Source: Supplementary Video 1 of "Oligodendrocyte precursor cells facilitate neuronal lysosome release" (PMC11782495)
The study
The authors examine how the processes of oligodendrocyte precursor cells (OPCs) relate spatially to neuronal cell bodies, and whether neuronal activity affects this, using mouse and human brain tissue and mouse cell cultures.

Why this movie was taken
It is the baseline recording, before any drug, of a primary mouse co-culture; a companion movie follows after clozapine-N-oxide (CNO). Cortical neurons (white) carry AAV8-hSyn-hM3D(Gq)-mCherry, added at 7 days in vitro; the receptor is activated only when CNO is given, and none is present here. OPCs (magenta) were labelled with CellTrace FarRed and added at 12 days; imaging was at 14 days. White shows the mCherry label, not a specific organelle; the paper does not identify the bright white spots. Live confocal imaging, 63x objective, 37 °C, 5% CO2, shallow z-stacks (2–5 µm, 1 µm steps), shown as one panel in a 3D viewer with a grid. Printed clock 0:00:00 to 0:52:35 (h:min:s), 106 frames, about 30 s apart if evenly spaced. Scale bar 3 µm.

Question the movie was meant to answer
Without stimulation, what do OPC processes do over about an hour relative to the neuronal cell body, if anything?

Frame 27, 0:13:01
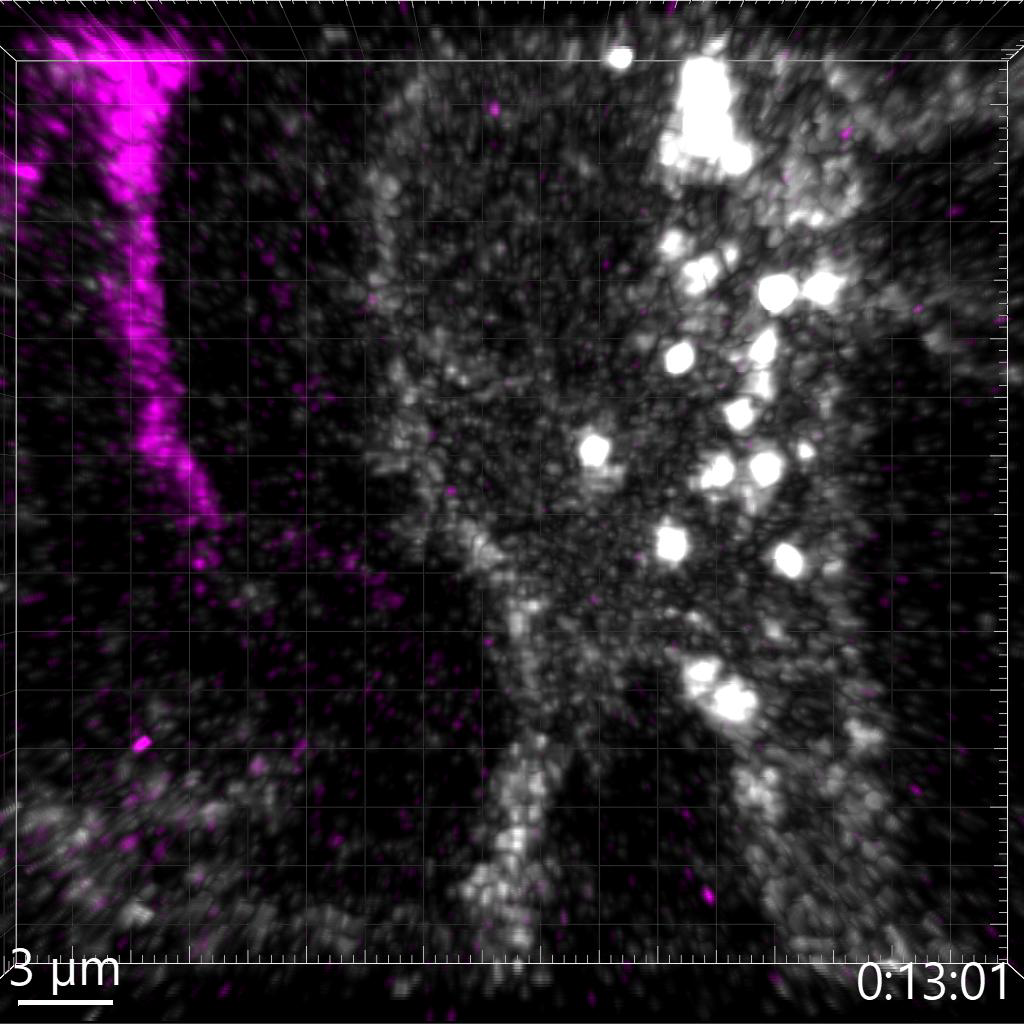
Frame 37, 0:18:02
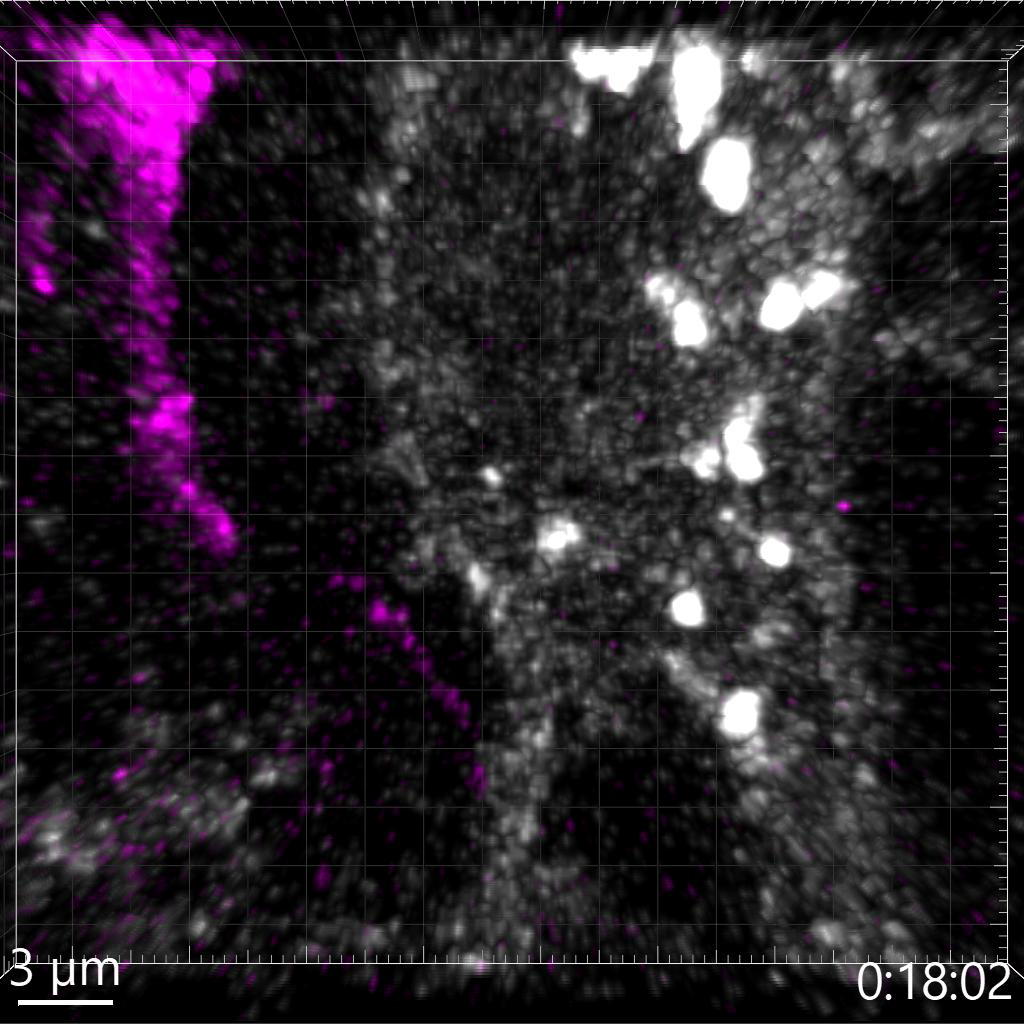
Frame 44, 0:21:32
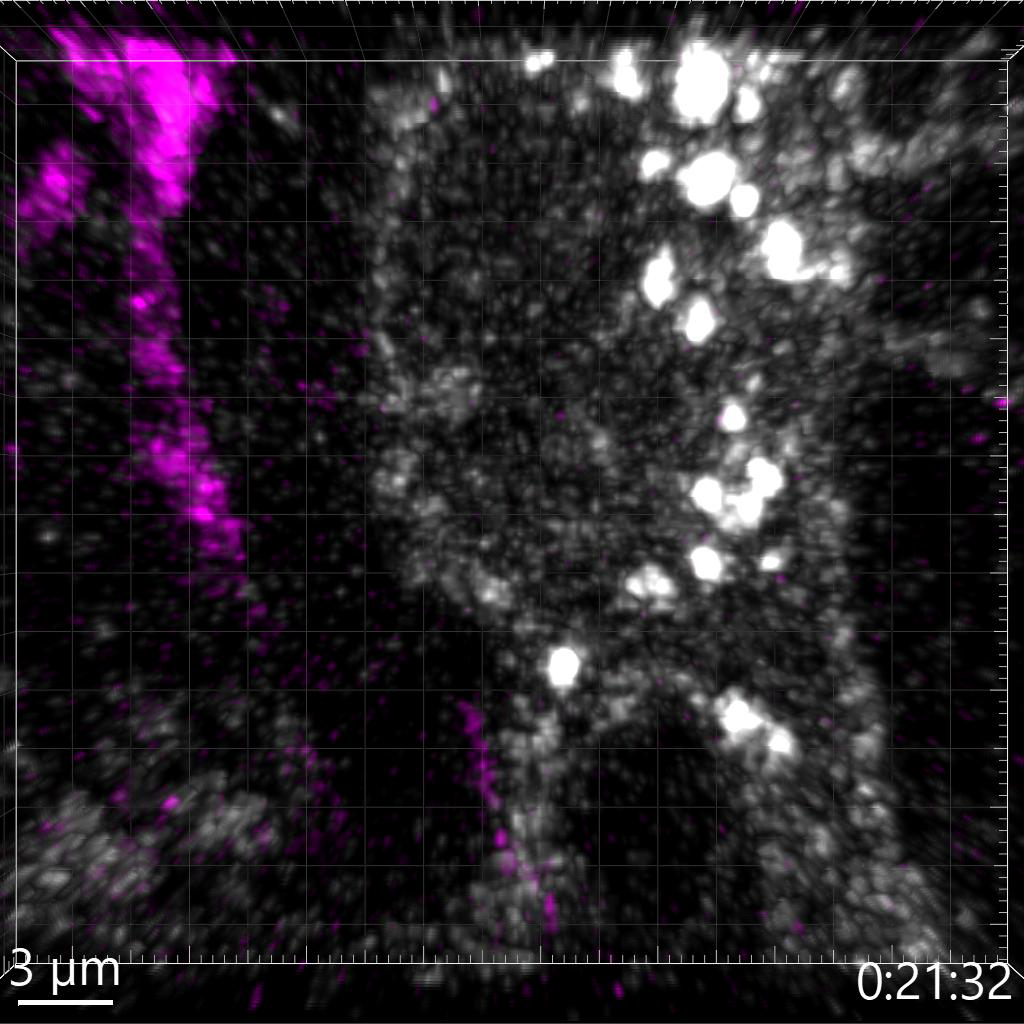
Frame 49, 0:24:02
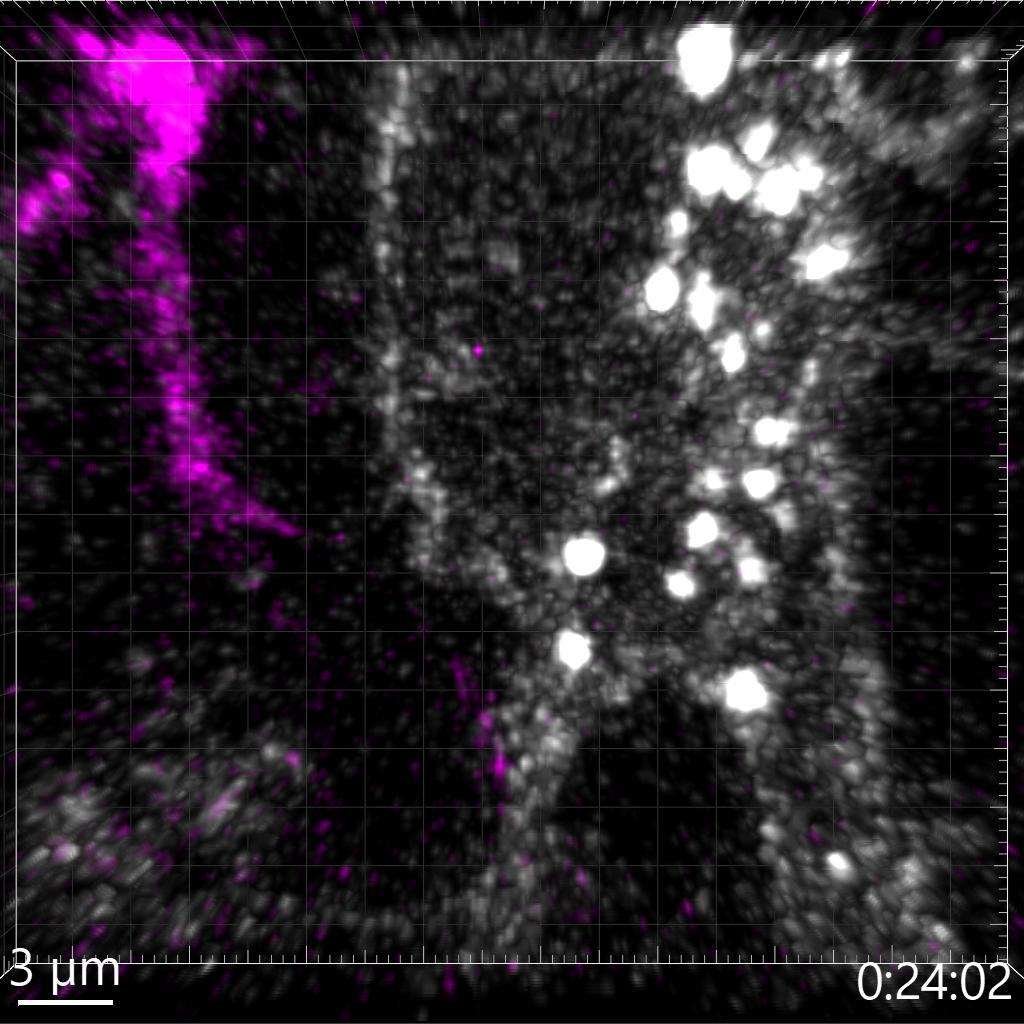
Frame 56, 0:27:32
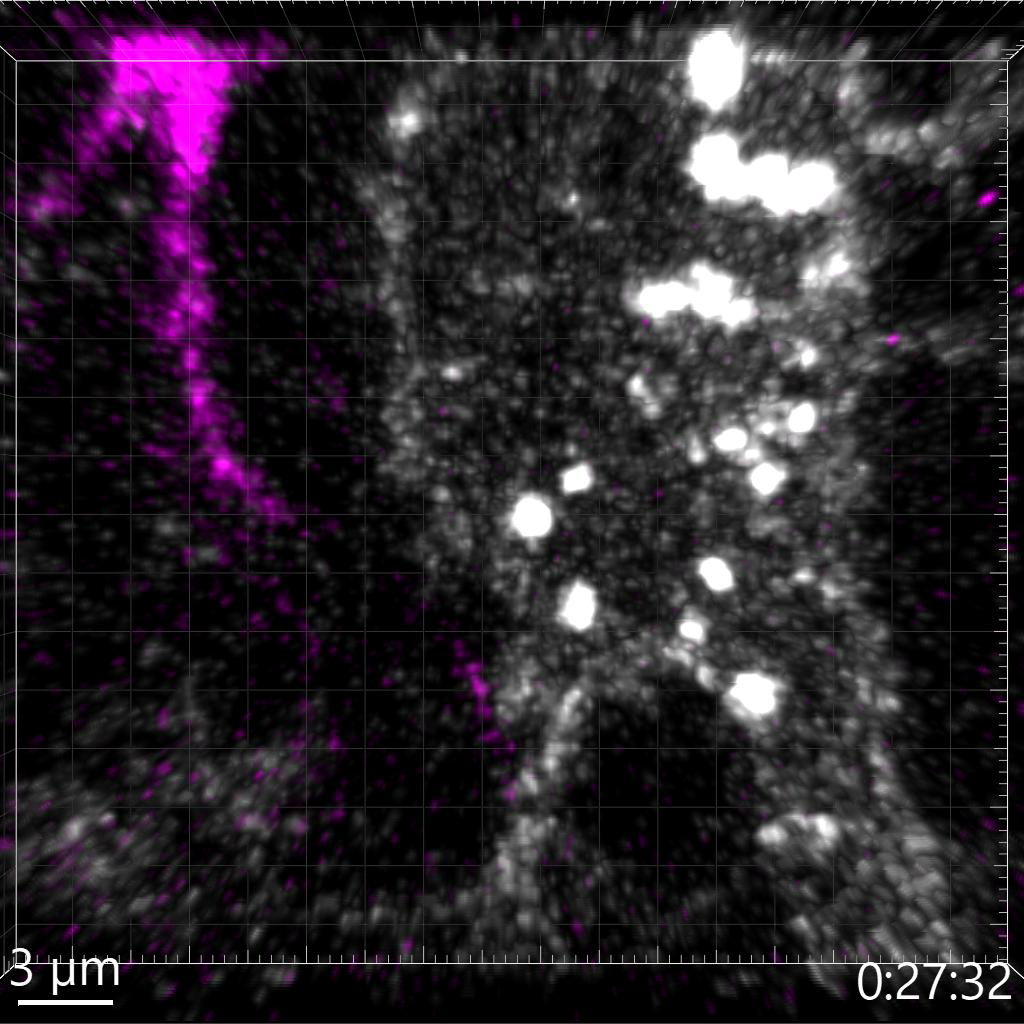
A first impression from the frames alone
MCherry bodies first settle on the OPC-facing side of the neuron as the OPC filament arrives. Seen: before about 16:31 nearly all large mCherry bodies lie on the side of the soma away from the OPC or near the fork. By 18:02, as the filament tip comes within about 1 µm of the nearer neurite, bright bodies appear at the adjacent soma margin and lower soma. By 19:32 two sit at that neurite's base, and one is parked there during the projected overlap (about 21:00-22:02). They move back into the soma after the overlap is lost, but this region is rarely empty of large bodies again while the OPC filament stays alongside. Inference: local glial proximity may bias vesicle or lysosome traffic toward the facing membrane, or traffic there may attract the process, or the timing is chance. A dim spot near the same margin at about 12:01 and bodies left of the fork early on weaken the claim. There is one event and no contact marker.

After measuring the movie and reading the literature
Neuron's bright bodies move as glial process arrives
In one event in one neuron, bright mCherry-filled bodies enter the part of the cell facing a glial precursor cell just as its thin process arrives, but the pairing does not recur later in the movie or in the one other movie where it could be counted, so a chance shift of bodies is the best, though untested, explanation.

The decisive tests, 3D tracking in many pairs with lysosome and contact markers, cannot be run on these rendered movies. What follows is one event in one neuron.

The neuron holds many bright mCherry bodies. Early on they crowd the side away from the OPC. As the OPC's thin filament reaches the nearer neurite, bodies appear in the lower soma facing it. After drift correction the facing zone is empty in 29 of frames 1-36 and in 0 of the 70 frames 37-106, with the mean count rising from 0.25 to 2.43. The filament closes from about 1.0 to 0.05 µm, in projection, within about 30 s of that step. 'First' is too strong: bodies were in the lower soma at frames 25-27. Presence within 2 µm of the margin was mostly confined to frames 37-48 and 61-66.

The inference that the process biases traffic is not supported. The filament had already measured 0.16-0.72 µm from the soma in frames 12-16 and 19-21 with no body in the zone, although specks can shorten that distance. Within either phase, body count does not significantly track distance (rho 0.01 and -0.17, p 0.07 for the second); the overall rho of -0.64 is one shared step. Elsewhere, 15 of 28 lasting tile onsets lie outside the facing zone, with a group at frames 43-50, and upper-right bright area falls by over 11 µm2 and returns. Going against this reading, the five onsets at frames 38-40 are all facing, and no other tile switches on in frames 36-42. A focus contribution is possible: the filament's elbow dims as its tip brightens, and a body is smeared just before it sharpens.

Video 2, apparently the same pair after CNO, shows 0.59 bodies within 2 µm of the facing margin with the filament within 0.5 µm, and 0.67 otherwise (rho 0.02, p 0.62). So 0 of 1 counted movie repeats it. That test had few bodies and no positive control, and is not an independent cell. Videos 3-6 were viewed but not counted.

The nearest result is in the source paper: Fig. 2F and Video 3 show one LysoTracker-positive lysosome recruited to an OPC contact and returning, and Fig. 2G shows exocytosis enriched within 1 µm of contacts. Its Discussion leaves the order of contact and fusion open. That the mCherry bodies are lysosomal is inferred.

Seen: one well-timed coincidence. Untested: its cause. Chance redistribution is the best reading (about 60%), with recruitment about 18% and focus change about 15%.

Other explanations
1. Contact-linked recruitment of lysosome-like bodies (the paper's proposed kind of event), about 18%. For: coincidence at f36-37, facing-only onsets at f38-40, Fig. 2F/Video 3. Against: no bodies at the earlier measured approaches; no association in Video 2; block-median nearest-body distance 1.55-4.1 µm after arrival, not docked.
2. A shared z or focus change revealing both filament segment and bodies, about 15%. For: the OPC elbow dims (24.6 to 19.7) while the distal part brightens (3.4 to 4.8) from f36 to f37; neurite peak brightness 94-99 at f39-40; body smeared at f38, diffuse patches in the lower soma at f28-33. Against: soma and nucleus diffuse signal roughly steady in block means. Not excludable without z planes.
3. Neuronal bodies attract the filament, about 4%. The authors raise lysosomal ATP as a possible attractant. Bodies at f25-27 preceded arrival but left; one event cannot order cause.
4. Lateral drift or threshold artefact, about 3%: step remains after drift correction and at most limits.

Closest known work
Nearest: PMC11782495 (the source paper, opened). Same: co-culture, lysosome recruited to an OPC contact, return to the cytosol, exocytosis near contacts. Differs: LysoTracker/LAMP1 rather than mCherry bodies, contact-scale distances, not this movie. Left as new: only one unreported coincidence of larger mCherry bodies with a filament's arrival at baseline; no new mechanism.
PMC13211787 (opened, passages): commentary restating that OPC contact promotes neuronal lysosome exocytosis.
PMC3931630 (opened, passages): mRFP/mCherry keep fluorescing in lysosomes; bears on body identity only.
PMC9278655 (abstract only): common red proteins aggregate in neurons, an alternative identity.
PMC11773302 (abstract only): OPC-dopaminergic neuron interactions; no organelle timing in the opening seen.
PMC12157537 (abstract only): microglial junctions with neuronal somata; different glia.

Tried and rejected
Drift as the cause (corrected; step remains). Sector limit (five tried; step at 560-680 px, blurred at 700). Filament distance as a continuous driver (no significant within-phase correlation). Repeat in Video 2 (largest lagged rho 0.11 within 20 frames). Onsets elsewhere as a control (15 of 28 outside the facing zone, but none of them in f36-42). The frame-37 boundary was chosen from the data, so no p value is attached to the step. A first registration script failed and was rerun. The broad-zone Video 2 count gave 1.0-1.8 bodies per block, dominated by one parked body, so a check's margin measure is preferred. Outline segmentation is approximate; distances are projected and magenta specks can shorten them. Not run: positive control of the Video 2 test on Video 1; body counts in Videos 3-6.

